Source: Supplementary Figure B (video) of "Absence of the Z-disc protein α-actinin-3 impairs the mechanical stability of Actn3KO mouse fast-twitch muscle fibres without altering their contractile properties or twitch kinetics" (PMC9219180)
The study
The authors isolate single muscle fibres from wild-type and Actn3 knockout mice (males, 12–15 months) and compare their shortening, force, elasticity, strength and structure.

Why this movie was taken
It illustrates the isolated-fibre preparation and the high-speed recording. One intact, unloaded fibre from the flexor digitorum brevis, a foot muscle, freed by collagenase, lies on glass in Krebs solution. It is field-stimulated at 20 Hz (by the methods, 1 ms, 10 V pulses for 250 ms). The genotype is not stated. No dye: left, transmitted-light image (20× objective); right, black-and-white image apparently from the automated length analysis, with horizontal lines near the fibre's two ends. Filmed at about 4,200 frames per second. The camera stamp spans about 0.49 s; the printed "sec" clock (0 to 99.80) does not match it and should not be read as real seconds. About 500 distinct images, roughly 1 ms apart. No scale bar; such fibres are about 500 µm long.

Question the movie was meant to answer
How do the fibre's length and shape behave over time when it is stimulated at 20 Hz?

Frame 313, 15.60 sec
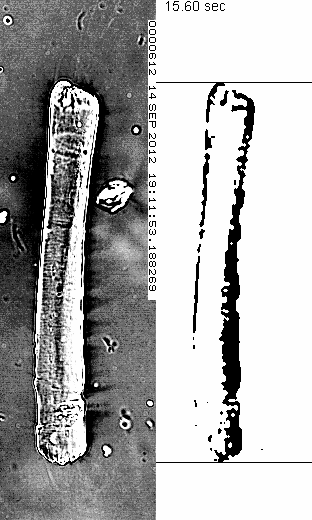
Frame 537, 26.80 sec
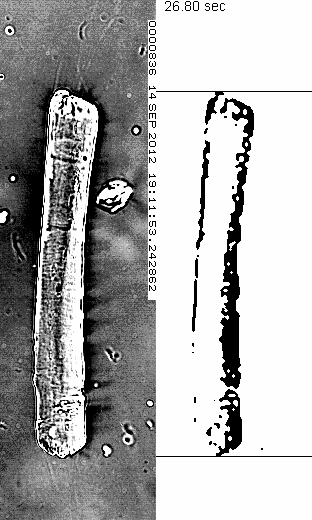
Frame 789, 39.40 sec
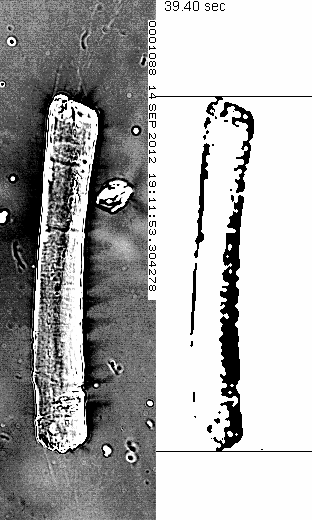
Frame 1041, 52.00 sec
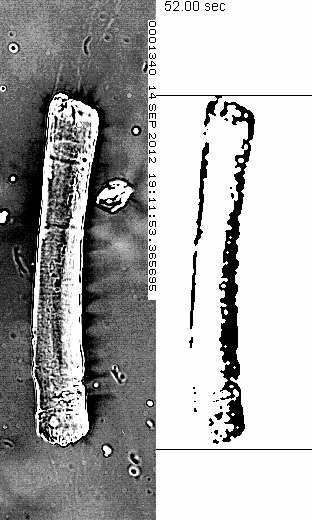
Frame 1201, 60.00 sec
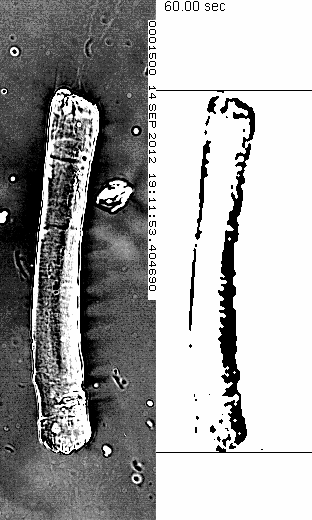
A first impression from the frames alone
The same length is held after twitch one but crossed quickly after the train. After its first twitch the fibre stays near 14% short, giving back only about 0.2% before the next pulse. In final relaxation it crosses this length at just over 2 fibre lengths per second. Sustained re-extension begins slowly, and speed peaks about 100 ms after the last peak, although the elastic push should be largest at the start. Length alone therefore does not set re-extension speed; a time-dependent brake is needed. Slow release of calcium from thin filaments and of cross-bridges is the leading guess; delayed release from the glass is the rival. A hold at one region should not slow the freely moving lower part, yet that part also started slowly, which favours a brake inside the cell or along its whole length.

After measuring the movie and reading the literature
Muscle fibre re-extends once activation fades, not before
One foot-muscle fibre stayed about 14% short after its first electrical pulse but later passed through that length quickly, most likely because under 50 ms had passed since a pulse the first time and 117 ms the second, and the paper's own length trace of another fibre shows the same pattern.

First, what was not tested: calcium, force, a myosin inhibitor, a non-adhesive surface, and a single twitch of this fibre. The mechanism below is inferred, from one fibre and one train.

An isolated foot-muscle fibre lying unloaded on glass shortens in five steps at 20 Hz and then re-extends. The first reader noticed that it stays about 14% short after pulse 1, yet later crosses that length quickly, and inferred a time-dependent brake.

The observation is right. I tracked marks on the raw image because the movie's lower measuring line sticks and is capped. After pulse 1 the fibre reaches 0.860 of resting length at 37 ms and regains 0.1-0.2% before pulse 2. Later it crosses 0.861 at 2.28 lengths per second; speed peaks at 2.38 about 126 ms after the last contraction onset.

But the two passages differ in time since a pulse: under 50 ms against 117 ms. At 48 ms the final relaxation itself runs at only 0.31 lengths per second. Length has a smaller effect: as the fibre gets shorter it turns round sooner, 37 falling to 27 ms.

Is the restraint inside the fibre or on the glass? All 7 of 7 non-overlapping regions, including both ends, start slowly. Sideways bowing is small in the slow phase and largest near peak speed. Both favour a restraint inside the fibre. Against this, the slowest region contains the stationary point at 100 ms, ends tend to lead (p 0.09, n = 7), and the stationary point wanders, so the grip on the glass slips. Adhesion probably contributes, and uniform adhesion is not excluded. Fading activation with cross-bridge detachment is the best main cause, about 75%.

The source paper already plots the behaviour. In Fig. 2b another fibre at 20 Hz shows the same flat step and late, fast re-extension. Its single twitch is nearly flat at 50 ms, then re-extends at about 2 lengths per second near 70 ms. So the first plateau is probably a twitch interrupted before it could relax. The passages read analyse only shortening; Additional file 1 shows fibre widths. Slow-then-fast relaxation of force and slower relaxation after longer activation are known.

What remains is a possible longer delay after a train than after a twitch, in one plotted fibre with unequal starting length. The observation is real, its explanation probably ordinary, and it is visible in the paper: low interest.

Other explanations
1. Grip on the glass, local and slipping. For: the paper says fibres attach firmly, over 70% at their centre portions; the slowest region contains the stationary point at 100 ms, ends tend to lead (p 0.09), and the stationary point wanders. Against as the main cause: 7 of 7 regions, including those at both ends, start slowly; bowing is small in the slow phase (5.3 to 7.5 px) and peaks at 17.9 px near peak speed, trailing speed by about 20 ms (r 0.79 without lag). Uniform adhesion is not excluded. About 15% as main cause; likely as a contributor.
2. Viscous drag of the bath. Against: this fibre shortens at over 8 L0/s after pulse 1, so drag does not limit movement at 0.3 L0/s under active force; elastic recoil may be weaker, but my rough estimate of drag delay is well under 1 ms (inference). About 1%.
3. Length alone. Against: more than tenfold different speed at the same length; a smaller length effect is present. About 3%.
4. Sarcomere give, weak regions first. For: 10% recovery spreads over 27 ms between regions. Sarcomeres were not resolved. About 5% as main cause; compatible with decay of activation.
5. Measuring artefact of the stuck line: real, but the raw image shows the effect. About 1%.

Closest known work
Nearest: PMC9219180 (source, opened): same preparation, same pattern plotted at 20 Hz in another fibre; re-extension not discussed. Left as new: only the raw-image measurements by region and delay for this fibre.
PMC11929500 (opened, passages): slow, then rapid relaxation of mouse fast muscle after a tetanus, the rapid part starting when one sarcomere population yields; fixed-end force, not unloaded length.
PMC7932984 (opened, passages): slow-then-fast relaxation in all myofibril types studied so far and, by citation, in intact skeletal fibres; slow phase attributed to cross-bridge detachment; isometric force.
PMC9138604 (opened, passages): review; wild-type mouse EDL relaxes more slowly as tetanus lengthens from 0.2 to 3.2 s, attributed to parvalbumin saturation; whole muscle.
PMC8624975 (opened, passages): calcium measured and modelled for single pulses and five-pulse tetani in mouse fibre types; no length.
PMC10197332 (opened, passages): unloaded FDB twitches at 0.2 Hz with calcium; no trains.
PMC12581944 (opened, passages): FDB relaxation velocity at 1 Hz, adhesion conditions included; no trains.

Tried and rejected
Overlay lines as the length measure: rejected, the lower line sticks and is capped. First set of six regions: two overlapped, so replaced by seven non-overlapping ones; mark m3 slid (apparent 27% overstretch) and is not used in them. Five smoothing windows changed the timings by at most 4 ms. Fixed single hold on the glass: rejected because the stationary point moves, but a slipping hold is not rejected. Looked for a sixth pulse: none. Comparison at equal delay rather than equal length accounts for most of the contrast. Nine literature searches found no paper on re-extension speed of unloaded FDB fibres after trains versus twitches; absence from these is not proof.

